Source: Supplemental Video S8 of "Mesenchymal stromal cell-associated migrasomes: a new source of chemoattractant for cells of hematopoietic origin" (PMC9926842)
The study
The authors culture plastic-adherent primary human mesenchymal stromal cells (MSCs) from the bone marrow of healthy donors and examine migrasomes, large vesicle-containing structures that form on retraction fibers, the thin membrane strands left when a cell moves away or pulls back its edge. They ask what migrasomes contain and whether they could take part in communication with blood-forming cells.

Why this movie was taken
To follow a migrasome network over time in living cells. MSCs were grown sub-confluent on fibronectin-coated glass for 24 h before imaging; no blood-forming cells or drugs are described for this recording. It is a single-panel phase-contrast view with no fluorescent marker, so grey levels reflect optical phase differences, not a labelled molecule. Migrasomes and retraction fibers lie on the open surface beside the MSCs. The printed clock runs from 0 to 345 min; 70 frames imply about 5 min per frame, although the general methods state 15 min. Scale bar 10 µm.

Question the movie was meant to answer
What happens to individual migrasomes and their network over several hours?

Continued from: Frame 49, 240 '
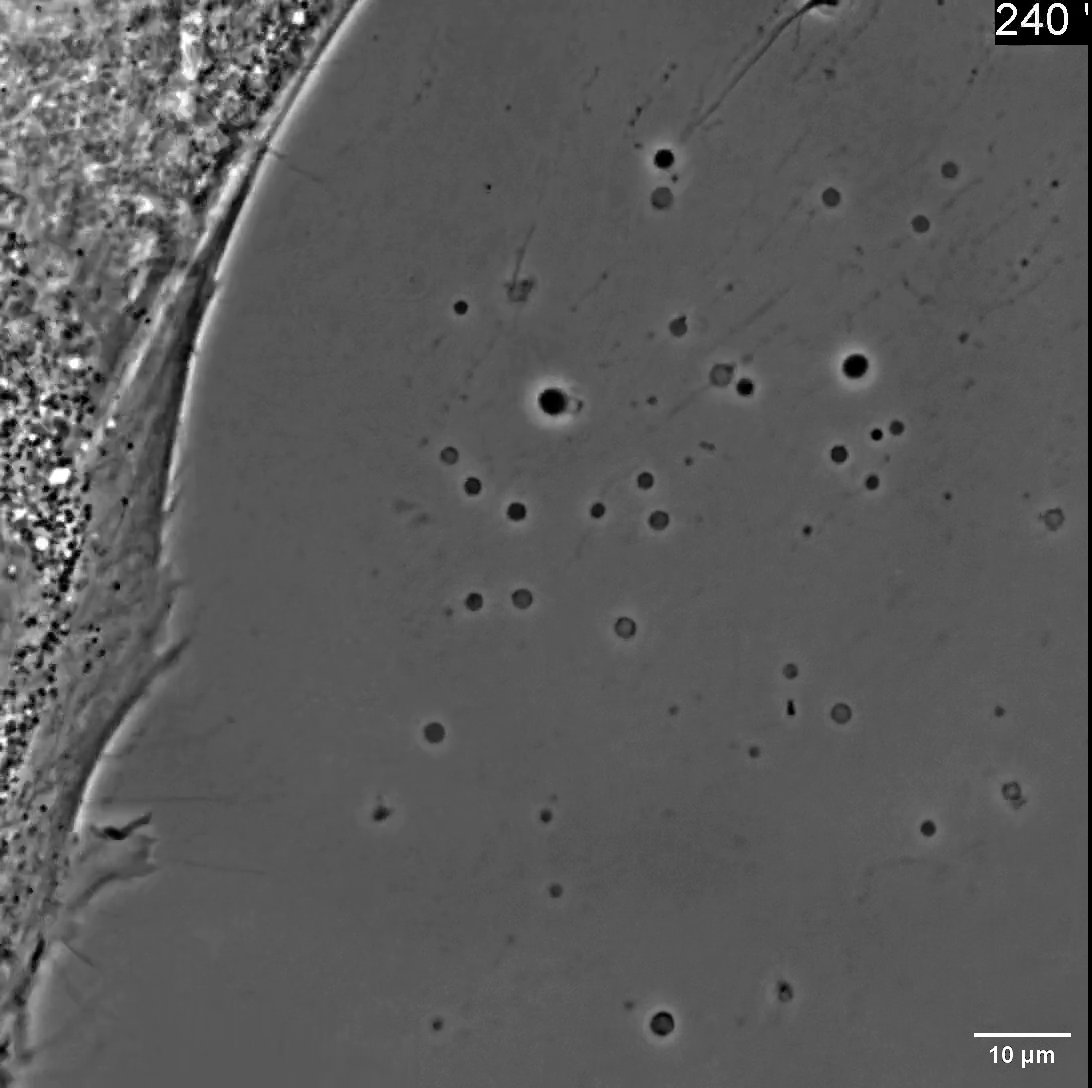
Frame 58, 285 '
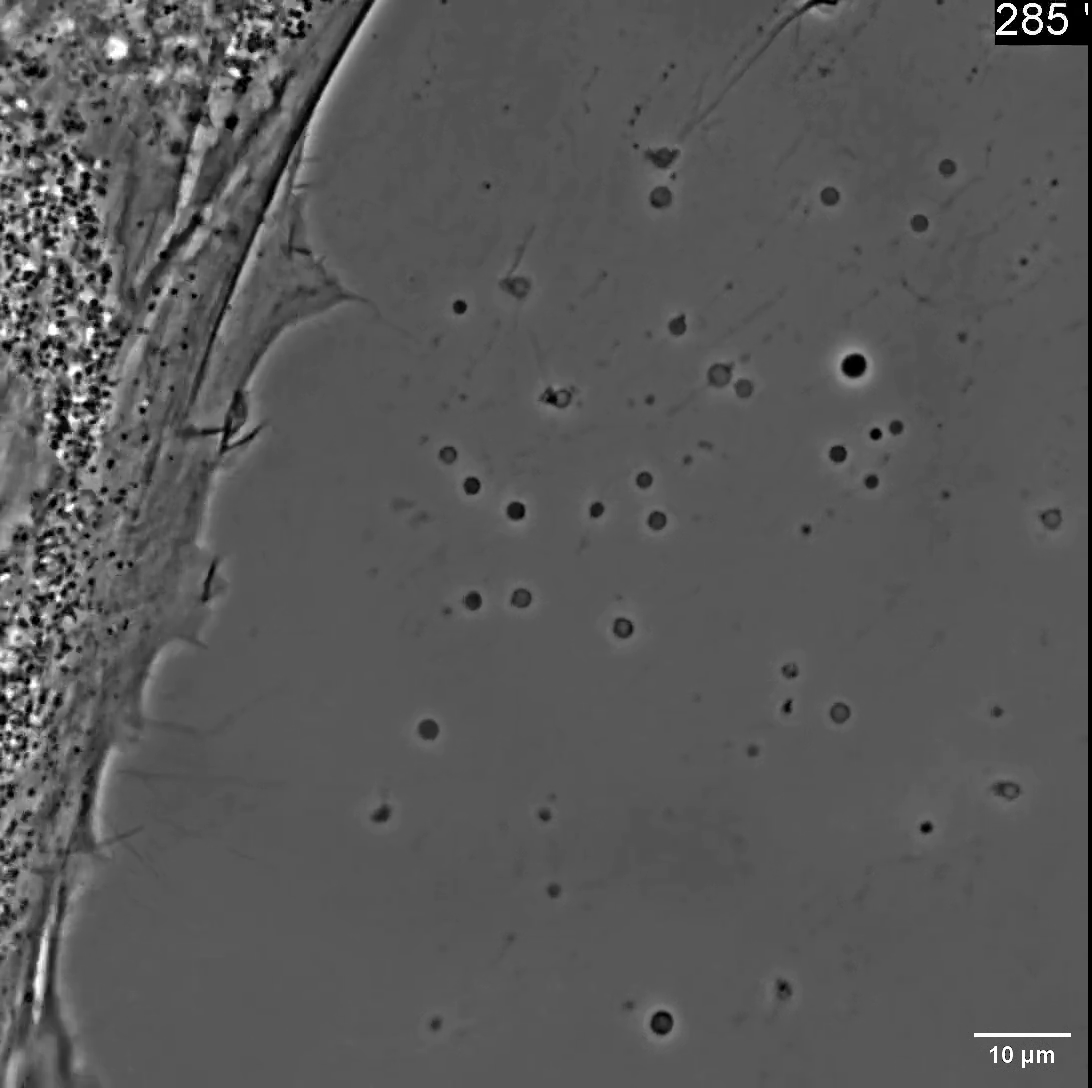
Leakage now reaches one of the largest migrasomes, while the leading sheet rebuilds a protrusive front too far away to have touched it. That migrasome stays dense to 250 min, but by 255 min only a small crumpled remnant is left beside a pale ring, probably its earlier companion. Such sudden content loss fits membrane rupture better than slow efflux. The dense member of a touching pair pales by 245 min, joining the neighbour that leaked earlier. A third, on a thick fiber, holds to 270 min and is a flattened remnant by 275 min with its fiber still attached, again showing that rupture does not need tether loss. Another equally large one stays dense, so size alone does not set lifetime. The body that grew on the tail's track also holds its size and content.

The leading sheet, probably the lower cell's, keeps moving up along the large cell, and its granules follow. It sends spikes and small ruffles past its dark edge band, and these fill into a lamella tapering to a tip about 12 µm ahead. The band stays behind, supporting a contractile actin bundle. The nearest migrasome remains untouched.

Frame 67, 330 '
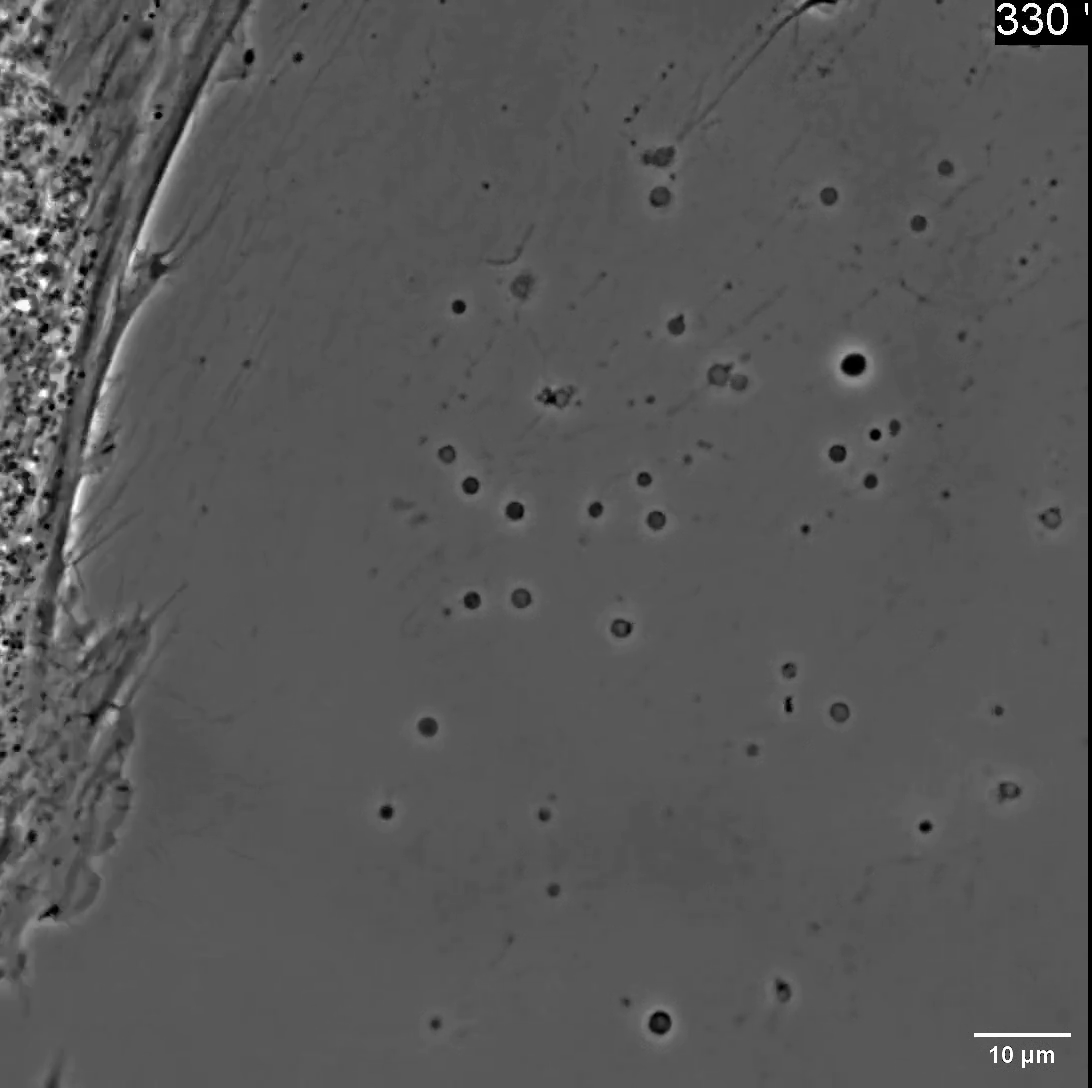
The leading sheet loses its grip, and its retraction lays down a fresh set of retraction fibers that already carry small bodies. Spikes and ruffles broaden the front until 310 min, when its upper end is already coming away. By 320 min the margin has snapped back about 20 µm, leaving thick, parallel tapered strands. Contractility probably overcame the upper adhesions, while scattered anchored points drew out membrane. The strands run back toward the lower part of the sheet, and the taut edge now exposed follows a boundary that had lain inside it. The lower cell has therefore probably pulled its sheet off the flank of the cell behind. By 330 min the strands have thinned to faint lines, while the lower margin spreads about 3 µm in ruffles.

Two dense bodies sit among the first strands as soon as they are bared. One is about 1.2 µm across; the other is irregular at 315 min and a round body of about 0.9 µm by 330 min. They fall within the size range of the older migrasomes, so early migrasomes are likely, though shed cell granules are an alternative. Smaller spots lie farther down.

The older network is quieter. Most dense migrasomes neither move nor pale, so this retraction did not visibly pull on them. The angular bead left beside the old tail rounds up and stays dense, consistent with lost tension. An emptied shell parts from its fiber, whose end curls, so some tethers break after leakage. One small migrasome becomes irregular and may be leaking.

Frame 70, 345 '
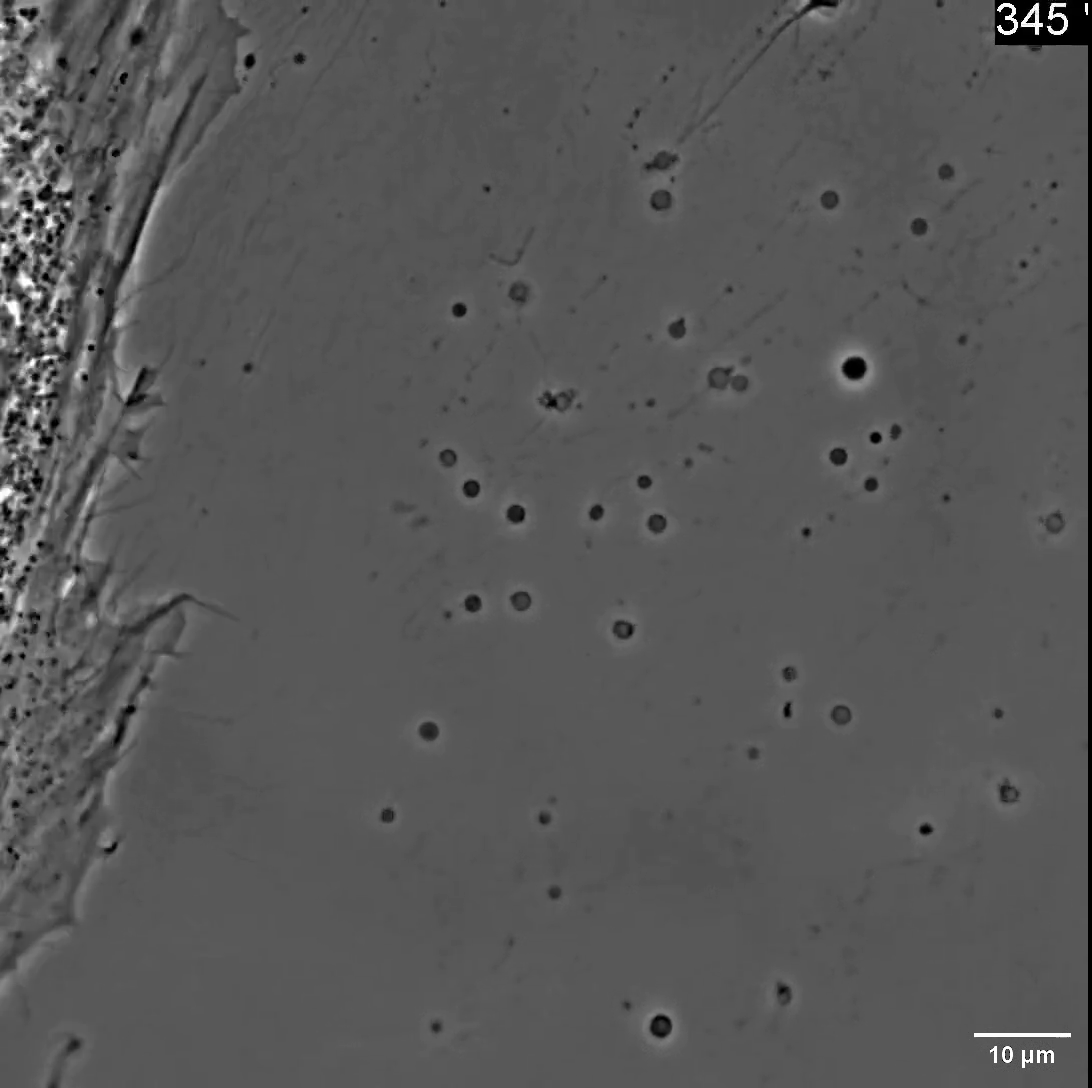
The margin switches back to protrusion, with its taut edge largely holding. The last spiked anchor point on that edge folds in by 335 min. New flaps and spikes then bud beyond the dark band, and the lower lamella pushes a ruffled, spike-tipped corner several µm outward by 345 min. A thin lamella also spreads about 4-5 µm from the upper margin in the final 5 min, stopping beside the larger of the two bodies on the new fibers. The recent retraction has not silenced actin assembly at this edge.

On the vacated ground the new bodies persist. The larger one keeps its size, about 1.2 µm, and the second, now round, reaches about 1.0 µm. Farther down, one spot darkens sharply by 335 min and stays at 0.8–0.9 µm while a nearby spot remains faint, so a focus change alone is a weak explanation. These are probably young migrasomes, caught before they could grow further.

In the older network, most dense migrasomes stay put with their content apparently retained. The bead left beside the lower cell's lost tail, dense for about three hours, loses part of its density in the last 5 min, perhaps starting to leak. After nearly six hours, intact migrasomes and emptied shells coexist, so individual lifetimes differ widely.

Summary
Mesenchymal stromal cells grip fibronectin and, when an edge pulls back, leave retraction fibers on which migrasomes sit. The network already existed at 0 min, so the movie mainly shows its fate. During the first 50 min, migrasomes slid along fibers, some neighbours apparently fused, and tense fibers recoiled. Both cells advanced until about 85–95 min, probably by actin-driven protrusion, and migrasomes at their edges disappeared. Some dense bodies then moved several µm rearward inside the margins. From about 95 min the cells retreated, probably as contraction overcame adhesion, and the ground they vacated held almost no dense migrasomes. The lower cell's tail released by 170 min.

Untouched migrasomes paled one by one, from about 50 min to 275 min, usually within one 5–10 min interval, leaving shells on the glass. New bodies also formed. A dense bead appeared on a fresh strand by 160 min, and a second body grew on the tail's track from a faint spot at 190 min to 2 µm at 225 min. From about 200 min a sheet, probably the lower cell's, spread along the large cell's flank, snapped back about 20 µm by 320 min, and the margin was protruding again at 345 min. That retraction left new fibers with a few bodies of about 0.8–1.2 µm.

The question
The movie answers the question well for loss and only partly for birth. It shows that the network thins and that individual fates differ. In the area no cell ever reached, about 30 strongly dense migrasomes at 0 min fall to about 8 by 345 min, among pale shells and few visible fibers. Leakage is the best-supported fate: one migrasome is dense at 45 min, pale at 50 min and still a shell at 345 min, and one of the largest collapses between 250 and 255 min. Several broke free or lost a fiber first, while others ruptured with a fiber attached. Fusion (15–20 min, by 100 min) and detachment or transport are likely. Uptake is supported by 20–30 min, 65–85 min and by the bare ground at 115 min, but not proven; in other cultured cells, engulfment of migrasomes by neighbours is common (PMC9786993). Growth of one probable new migrasome was followed to a plateau, but without a visible fiber. Without a label, content is inferred from optical density.

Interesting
1. Stromal cells may take back migrasomes, their own or a neighbour's. Bodies vanish at ruffles, move rearward, and do not reappear after retraction. I am moderately confident; local destruction is the alternative. Labelling migrasomes and cells differently, with a pH-sensitive dye and inhibitors of actin or macropinocytosis, would test this.

2. Migrasomes leak abruptly and individually, far from any cell. This suggests membrane rupture that could release content in pulses; rupture or leakage is an accepted mode of migrasome action (PMC9786993). I am confident about the sudden paling, less about its cause. In a sister recording imaged every 10 min, the migrasomes I measured stayed dense for about five hours, so imaging stress or culture conditions could contribute here. Recording a soluble cytosolic reporter with a membrane marker, varying light dose and osmolarity, would separate these.

3. Retraction yields few migrasomes, and some appear late. Most strands at 130–150 min faded bare, yet one body began to swell some 20 min after the tail had gone and doubled its diameter in 30 min, about 25 µm from the nearest cell edge. In the sister recording, migrasomes on visible fibers grew to about 2 µm over roughly an hour. Residual membrane may therefore swell without an obvious link to the cell. In other cells, tetraspanin 4 recruitment is needed for such swellings to grow and persist (PMC9950420). Confidence that the body is a new migrasome is moderate, because thin fibers are hard to see. Tetraspanin-4 and membrane imaging with traction-force measurement would test this.

